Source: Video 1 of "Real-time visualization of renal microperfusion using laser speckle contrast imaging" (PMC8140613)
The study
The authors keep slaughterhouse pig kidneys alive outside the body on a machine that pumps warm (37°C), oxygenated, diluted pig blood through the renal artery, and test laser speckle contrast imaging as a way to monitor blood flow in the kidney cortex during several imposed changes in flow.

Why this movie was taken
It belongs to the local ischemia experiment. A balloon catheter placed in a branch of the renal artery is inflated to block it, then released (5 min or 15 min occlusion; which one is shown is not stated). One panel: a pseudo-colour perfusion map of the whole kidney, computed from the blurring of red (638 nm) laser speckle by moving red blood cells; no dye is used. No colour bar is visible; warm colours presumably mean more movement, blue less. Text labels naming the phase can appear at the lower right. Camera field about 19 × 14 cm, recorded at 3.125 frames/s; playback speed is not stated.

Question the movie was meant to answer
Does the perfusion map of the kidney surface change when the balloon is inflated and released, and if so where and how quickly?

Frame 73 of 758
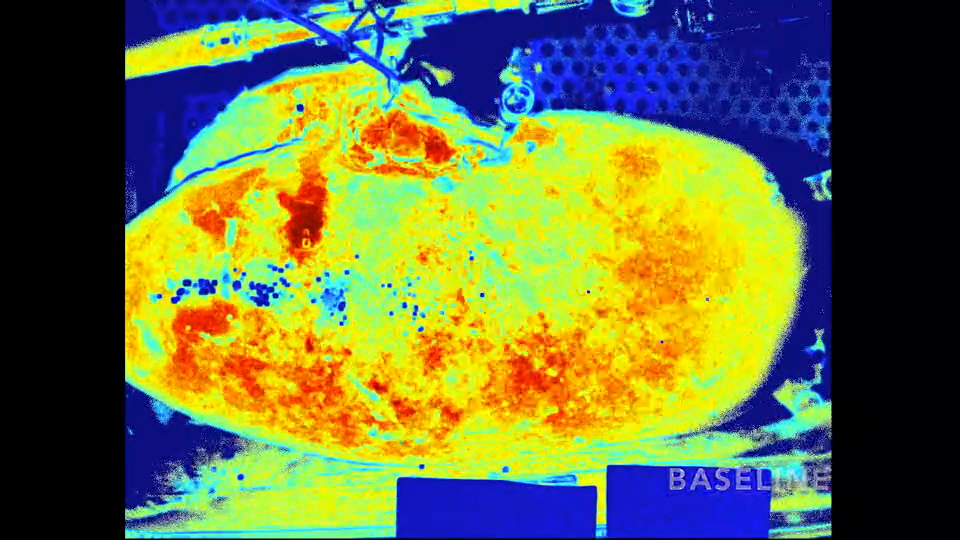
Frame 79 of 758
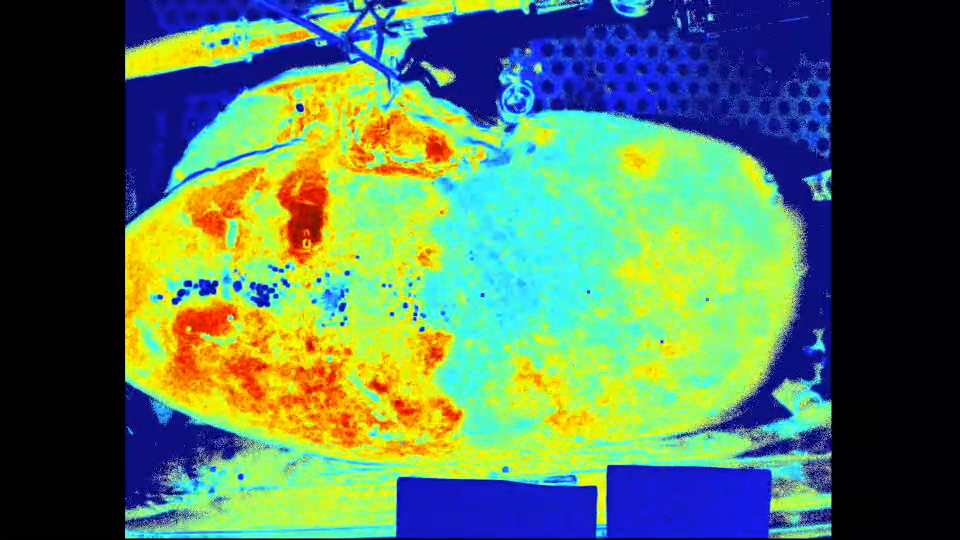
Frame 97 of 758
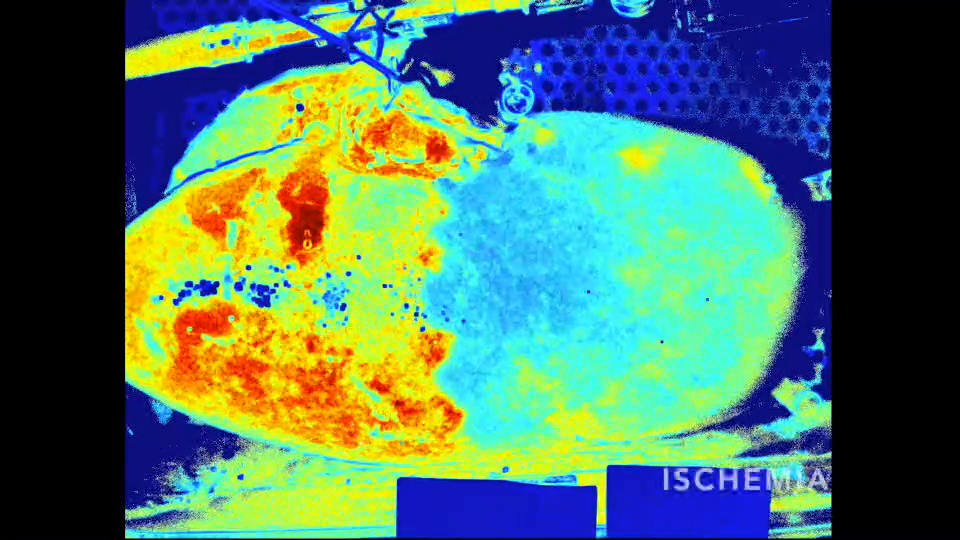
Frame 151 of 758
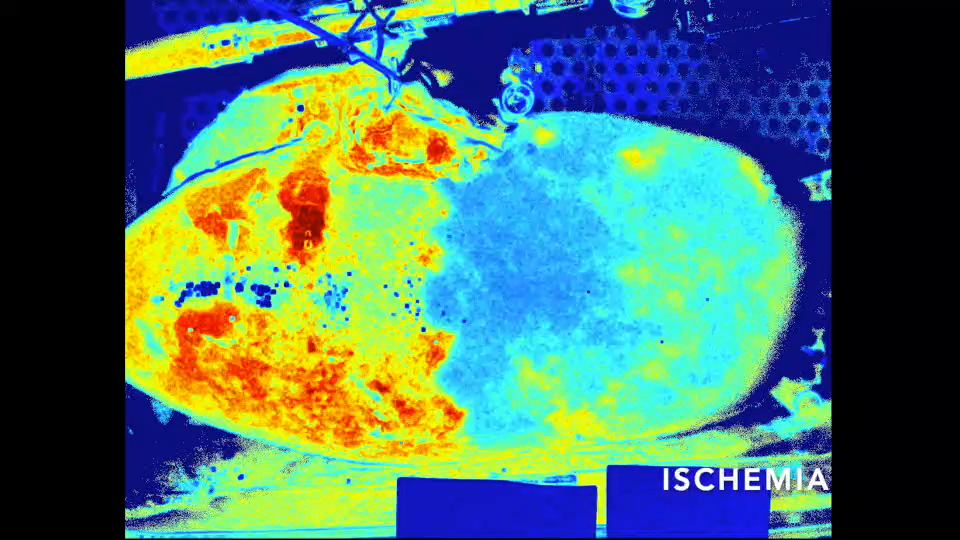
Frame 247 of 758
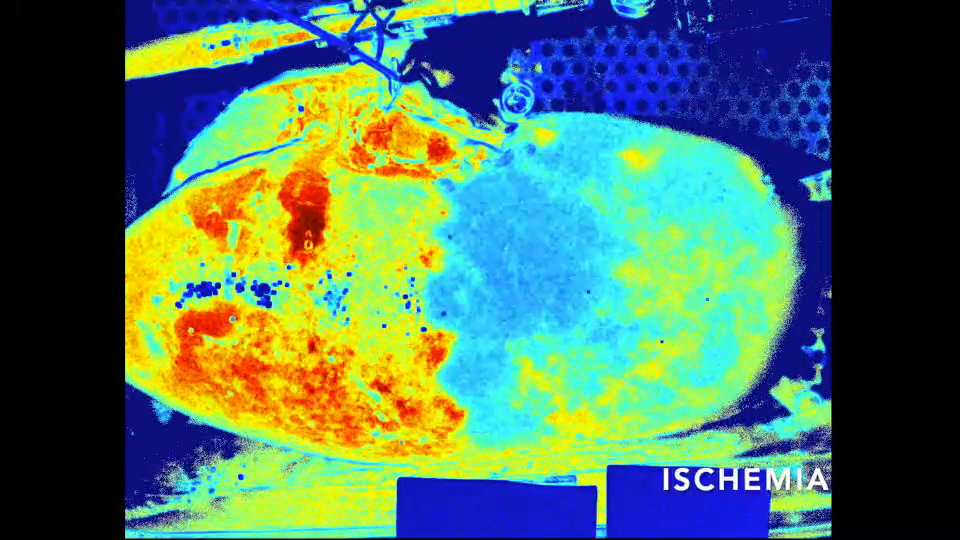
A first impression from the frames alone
Tissue volume follows flow with a long lag in both directions. Seen: red-cell motion makes most of its fall by frame 79 and nears its plateau by about 151, yet the polar rim keeps drawing inward through 343. After release, motion exceeds baseline by 457, while the rim is still moving outward at 481 and is nearly back by 539. Established: renal turgor depends on vascular, interstitial and tubular fluid under pressure. Inference: the fast part is vascular emptying, and the slow part is probably tubular or interstitial fluid draining and being filtered again. If so, the outline is a dye-free hint of filtration that the perfusion value does not contain. Passive viscoelastic creep of the capsule could give the same lag.

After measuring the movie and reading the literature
Starved kidney deflates slowly, then refills fast
In one recorded blockage in one machine-perfused pig kidney, the half cut off from blood shrank by a few per cent, partly in seconds and partly over minutes, but swelled mostly back within about half a minute of release, so the two directions did not lag equally.

What cannot be decided comes first: no weight, venous outflow or urine trace accompanies this movie, so which fluid moves is untested, and the clean evidence is one occlusion in one kidney. The asymmetry was not reproduced in either other movie.

The first reader saw the pole's outline lag behind red-cell motion both ways. The movement is real and the inward lag is right; the outward lag exists but is much shorter.

The dark surround means over- or under-exposure, so the outline is a raw-intensity contour, not a perfusion threshold. The right rim moves in 6.5-9 px with unchanged sharpness. Two rim beads move about 5 px while a holder block stays within 0.1 px. The perfused half moves up to 3.6 px the opposite way with little strain along each row, though it also rotates or tilts slightly. The organ shortens on the blocked side; it does not simply drift.

Matching to Fig. 5d gives about 0.8 s per frame. By frame 79 motion had made 75% of its fall, the right rim 14-21%; at 343 the rim was at 92-97%. The fall has parts of about 10 s and of minutes. On release the right rim regained 68-77% by 463 and 86-90% by 481; the top edge was slower (78%). A slower recovery part of 15-83 s is present in all four bands. A linear material fitted to the fall should still be 3.4-4.2 px short at 50 frames; three of three right-rim bands were 0.2-0.6 px short. Simple linear creep fails; non-linear poroelastic behaviour does not.

Fast bulk refill weakens the filtration reading: several millilitres within about 30 s fits arterial inflow better than filtration. That volume is a rough inference. The slow fall may still include tubular fluid, since rat MRI shows tubular and blood fractions both falling on aortic occlusion, and size alone cannot separate them.

In the gas-bubble movie of the same kidney all four bands draw in. Two are nearly back while mean pole motion is at its minimum, but the third right-rim band and the bead's sideways shift are not, and reperfused islands are already appearing. This suggests, without proving, that outline and motion can separate. In the SDF kidney the perfused side creeps similarly, but fixtures move and return is incomplete.

The source neither reports nor plots this. Shrinkage on inflow occlusion is known, nearest in PMC13675240; what is left is the regional, asymmetric time course, not found in my open-literature searches. Deciding test: kidney weight, venous and urine outflow through occlusion, with and without a clamped ureter.

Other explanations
1. Slow tubular/interstitial drainage, refilled by filtration (first reader). For: 2.4-4.4 min fall; 25-61% of recovery is slower (15-83 s); rat tubular volume falls. Against: recovery is much faster than the fall and the bulk returns too quickly for filtration (inferred). As two-way filtration signal 0.1; as main part of the slow fall 0.2. Cannot be tested here.
2. Linear viscoelastic creep. Against: superposition fails in 4 of 4 bands of one event, far beyond what a 20% inflow overshoot would plausibly add (estimate, not modelled). Non-linear or pressure-dependent (poroelastic, collapsible vessels) versions remain open. Linear form 0.05.
3. Exposure artefact from darkening blood. Against: beads and texture move, edge profile shifts in parallel, perfused half moves oppositely. May be why E1 moves more (8.9 px) than beads (about 5 px). Raw intensity could not be checked. Main cause 0.05.
4. Rigid drift, rotation or tilt. Against: holder block still, opposite motions in two halves, row-wise shortening on the blocked side. For: the perfused half does rotate or tilt a little. Main cause 0.05, contribution likely.
5. Leak or collateral flow: pole motion crept from 109 to 131 during occlusion while the rim kept shrinking, so it does not drive the slow phase.

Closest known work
NEAREST: PMC13675240 (opened in passages): rat, suprarenal aortic occlusion; kidney size, blood and tubular volume fractions fall, most parameters return within 4 min. Same: reversible shrinkage on inflow block, with compartments measured. Differs: whole organ, in vivo, MRI; passages read did not compare fall and recovery rates. Left as new: regional, seconds-scale two-phase fall with faster refill in one ex vivo pig kidney event.
PMC11417087 (review, opened in passages): aortic occlusion -8 +/- 1%, venous +5 +/- 1% kidney size; size alone cannot separate blood from tubular volume, which limits the first reader's inference.
PMC10665518 (opened in passages): ex vivo pig kidney stiffness changes rapidly with haemodynamics; no outline in passages read.
PMC9755276 (opened in passages): LSCI of ex vivo pig kidney, imposed motion corrected; no shrinkage in passages read.
PMC11687212, PMC9776285 (opened in passages): pig kidney machine perfusion; no usable clearance value found.
PMC3585384 (search hit only): rat ischaemia/reperfusion MRI, not opened.

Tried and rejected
Perfusion-threshold artefact (mask is exposure; landmarks agree). Whole-organ translation. Linear creep. Equal lag in both directions. NOT USABLE: box2TR corner (tracking jumped, captions cross it); texture match in the core from baseline to ischaemia (NCC 0.26-0.35 in places); perfused-half texture in SD002 ischaemia; SD003 ischaemic texture (no match). NOT RUN: digitising the flow curve; modelling the release overshoot in the linear test; raw-intensity edge (raw data not supplied). Jet inversion is approximate, so motion values are ordinal, and source maps average 7 frames. AGAINST MY READING: slower second recovery component in all bands; top edge slower than right rim; E1 and post-release perfused half (-0.5 px) did not return exactly to baseline; SD002 bead x did not re-expand with E2/E3; SD003 incomplete return.

